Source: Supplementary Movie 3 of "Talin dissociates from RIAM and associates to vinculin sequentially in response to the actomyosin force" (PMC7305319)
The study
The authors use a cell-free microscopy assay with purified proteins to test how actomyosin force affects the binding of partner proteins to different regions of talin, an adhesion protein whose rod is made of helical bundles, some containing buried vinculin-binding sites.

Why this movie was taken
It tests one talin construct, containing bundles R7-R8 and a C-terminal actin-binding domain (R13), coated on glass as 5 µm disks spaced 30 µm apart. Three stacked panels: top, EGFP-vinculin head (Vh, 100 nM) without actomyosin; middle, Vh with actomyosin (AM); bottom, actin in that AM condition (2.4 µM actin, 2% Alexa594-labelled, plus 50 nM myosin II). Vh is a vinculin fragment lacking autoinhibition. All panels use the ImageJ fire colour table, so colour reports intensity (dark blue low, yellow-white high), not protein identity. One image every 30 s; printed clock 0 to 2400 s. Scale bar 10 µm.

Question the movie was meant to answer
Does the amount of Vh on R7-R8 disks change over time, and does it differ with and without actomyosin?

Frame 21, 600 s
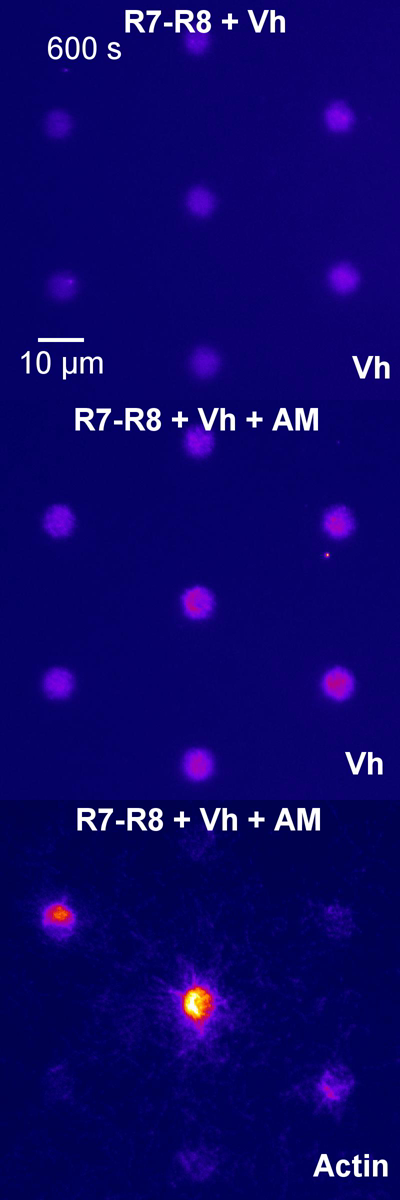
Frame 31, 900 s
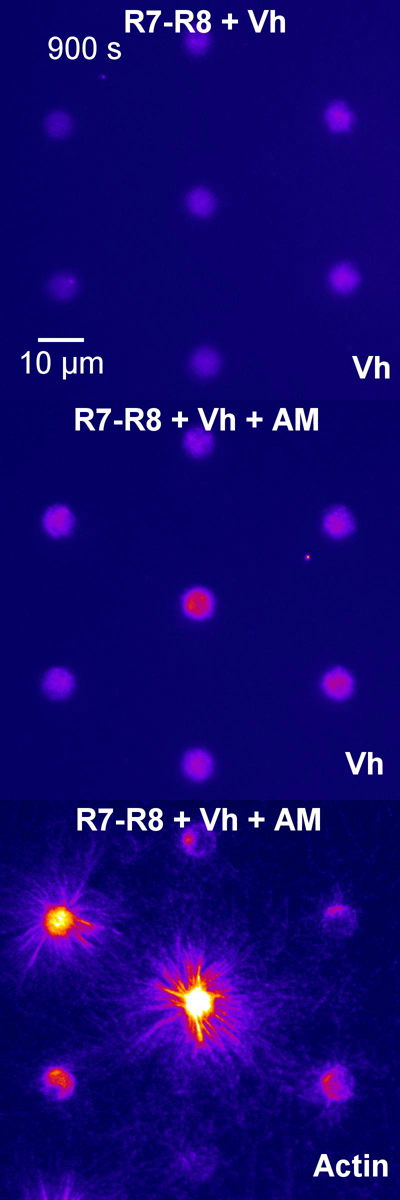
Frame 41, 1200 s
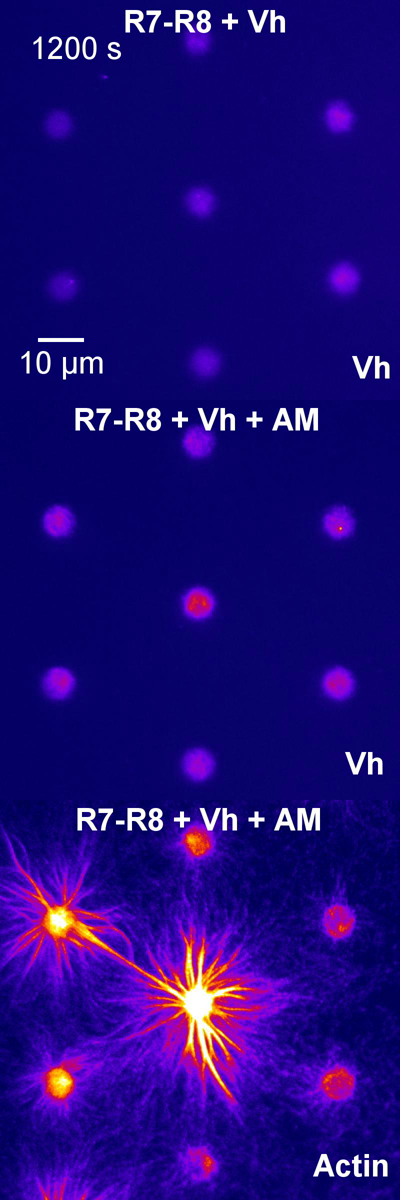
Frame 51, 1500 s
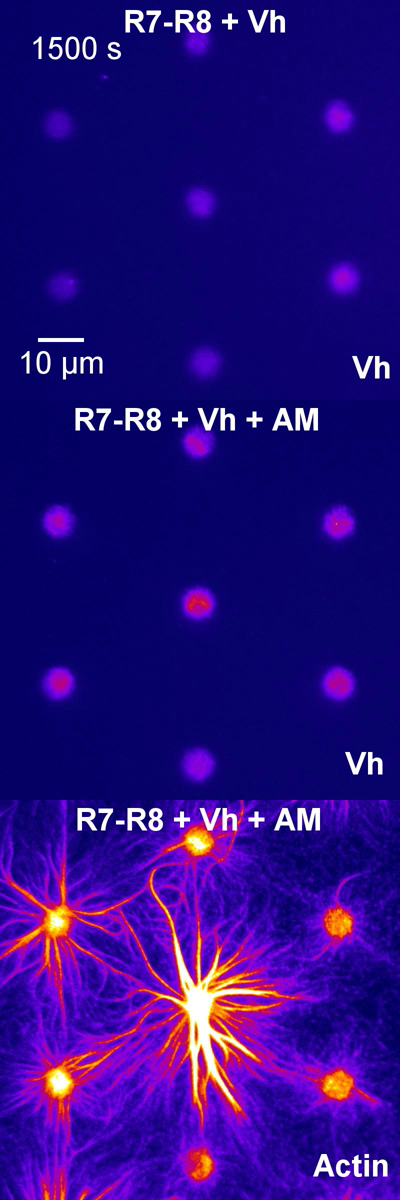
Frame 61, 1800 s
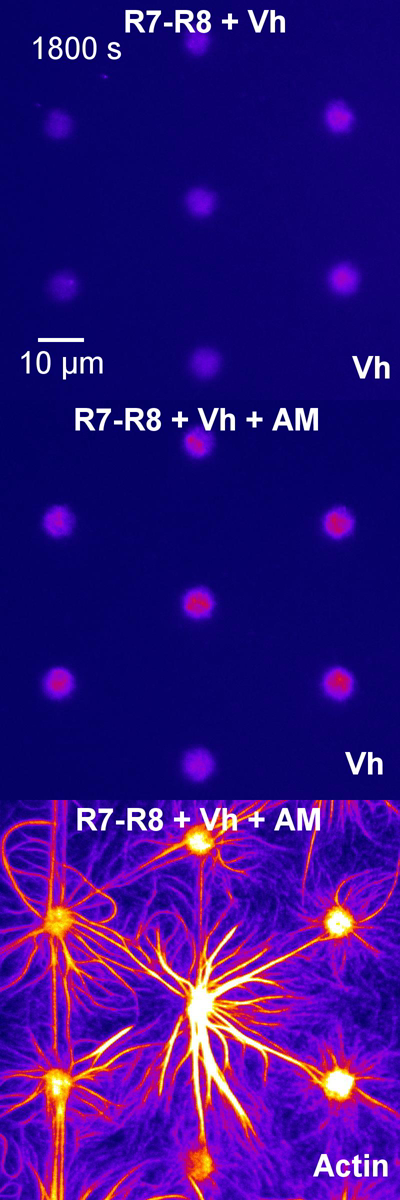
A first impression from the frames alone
Vh gain is delayed, staggered and transient on each disk while actin remains. Seen: Vh on the central disk rises only after its actin is already dense, then dims although the actin core stays saturated. Other disks repeat the rise at their own later times, so a global focus or lamp change does not explain it. Known: vinculin head bound to an exposed helix can hold a bundle open, so a lasting signal might be expected. Inference: the fading may reflect bleaching, Vh release, refolding as load drops, or removal of talin from the glass. The rise marks a possible weak force response in R7-R8 that a field average would hide.

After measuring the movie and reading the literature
"Unresponsive" talin R7-R8 gains vinculin, then partly fades
In one movie, six of seven spots of a talin piece said not to bind vinculin under actomyosin gained about 33 to 72% more vinculin head after their own actin built up, then faded, with part of the fade explainable by bleaching or slow loss.

No test here can show the cause: the paper offers no R7-R8 field without myosin, no labelled talin, no site mutant and no force readout, and only one R7-R8 movie with vinculin head (Vh). What follows concerns seven disks.

The movie is presented as showing no Vh binding under actomyosin. Measured disk by disk, six of seven gain Vh, by 33 to 72%, 60 to 270 s after their own actin half-fills. Disks fire at different times, in the same order for actin and Vh; shuffling disk identities weakens the match (p=0.015 and 0.0014). Individually the match is less sharp: own actin is the best predictor in only two of six disks. Focus or lamp changes are excluded, since disks move oppositely in the same frames. Actin leakage is excluded too: bundles between disks add under one unit.

The seventh disk holds plenty of actin but no aster of its own, and its Vh only falls. That suggests pulling matters, but one disk cannot prove it. Against a simple aster trigger, Vh rises before the surrounding actin is half full in six of six, and the non-riser's surrounding actin was not low.

R1-R2-R3 and R11 show the same delayed rise, much larger, in 13 of 13 disks. None of these falls on unclipped pixels, and the paper's own average shows Vh on R1-R2-R3 climbing while actin declines. All six R7-R8 risers do fall, faster than before their rise and faster than the seventh disk. How much Vh truly leaves is unclear: 17-40% of the gain by one correction, 14-70% by another. Bleaching, release and talin loss all remain; RIAM on R7-R8 also drops 16-21% with actomyosin. "While actin remains" is fully true of two of six disks.

The paper says R7-R8 "does not bind Vh at all", yet its kymograph shows the step and its 76-disk average a shallow hump, flattened by the axis and by averaging disks that respond at different times. So the data are in print; the event is not described. It bears on one argument: absence of binding is used to exclude the site in R13, which all three constructs compared carry. A weak response would leave R7, R8 and R13 all possible.

Single-molecule work shows R7-R8 can unfold near 15 pN, and R8 can bind vinculin unloaded, so a weak response is unsurprising. The safe result is "little", not "none", for this field; reversibility is a lead.

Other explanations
1. Actin light leaking into the Vh channel (about 3%). Against: Vh lags actin in 6 of 6; 1 bright-actin disk has no rise; outside disks, pixels with actin >180 exceed dark ones by only 0.5-0.8 units, against disk gains of 12-28. For: correlation outside disks is weakly positive (0.06-0.29).
2. Focus, drift or lamp change (about 2%). Against: opposite trends in the same frames; background steady.
3. Dense actin trapping or concentrating Vh, or altering local optics, without exposing a site (about 18%). For: gain lies over the actin core and Vh follows disk actin more closely than aster growth. Against: bottom disk; bright bundles carry little Vh; RIAM on the same construct falls, not rises (6 of 6 disks, end/max 0.79-0.84), though it is another protein, fluorophore and movie.
4. The site is R13, not R7-R8 (about 20%, inside the best explanation). Excluded in the paper only by assuming no binding here.
5. Bleaching or uniform decline alone for the fall (about 40%). For: bottom disk declines 14e-5/s; newly bound Vh may bleach faster than it exchanges. Against: post-peak slopes exceed both references in 6 of 6; Vh does not fall in 13 of 13 disks of Movies 1-2, but those were still filling and exposures are unknown.
6. Talin pulled off the glass as main cause of the fall (about 15%). For: RIAM on R7-R8 falls 16-21% with actomyosin against about 4-7% without. Against: Vh ends above its pre-rise minimum in 6 of 6. Not excluded.

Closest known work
Nearest: PMC7305319 (source; opened). Same movie, kymograph and hump; differs in concluding no binding. Left as new: the per-disk size, timing and fading, and that averaging and axis scale hide it.
PMC4941051, 2016 (opened, passages): single R7-R8 unfolds in one step near 15 pN, R8 alone near 5 pN; no Vh kinetics under actomyosin.
PMC8009661, 2021 (opened, passages): R8 binds vinculin without tension, which may account for Vh present at time 0; no force-induced rise.
PMC6054372, 2018 (opened, passages): R7-R8 expected to unfold under cellular load; clamping R8 did not alter vinculin FRAP.
PMC10354202, 2023 (opened, passages): high force removes vinculin from talin R3, head more slowly; different bundle.
PMC12757075, 2026 (opened, passages): Vh recruited by contraction in a similar assay with alpha-catenin; different protein.
PMC3916842 (original talin-vinculin actomyosin assay): tried, not in open collection, not read; it could hold reversibility data.

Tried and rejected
Channel leakage, focus or lamp change and repeated frames: tested, rejected. My first clipping check in Movies 1-2 was faulty because the top of the fire table is flat; redone in a check: up to 71% of core pixels are clipped in the brightest disks, so "no fall" there rests on unclipped pixels only (end/peak 0.986-1.000 in 13 of 13). No-actomyosin disks were unusable as bleaching correction (still filling), so one non-rising disk and own pre-rise slopes were used; they disagree. An earlier idea that aster growth triggers the rise was weakened because Vh precedes ring filling. Movie 6 and 10 edge labels were ignored. First slope script failed and was rerun. Searches found no report of transient Vh binding to R7-R8.

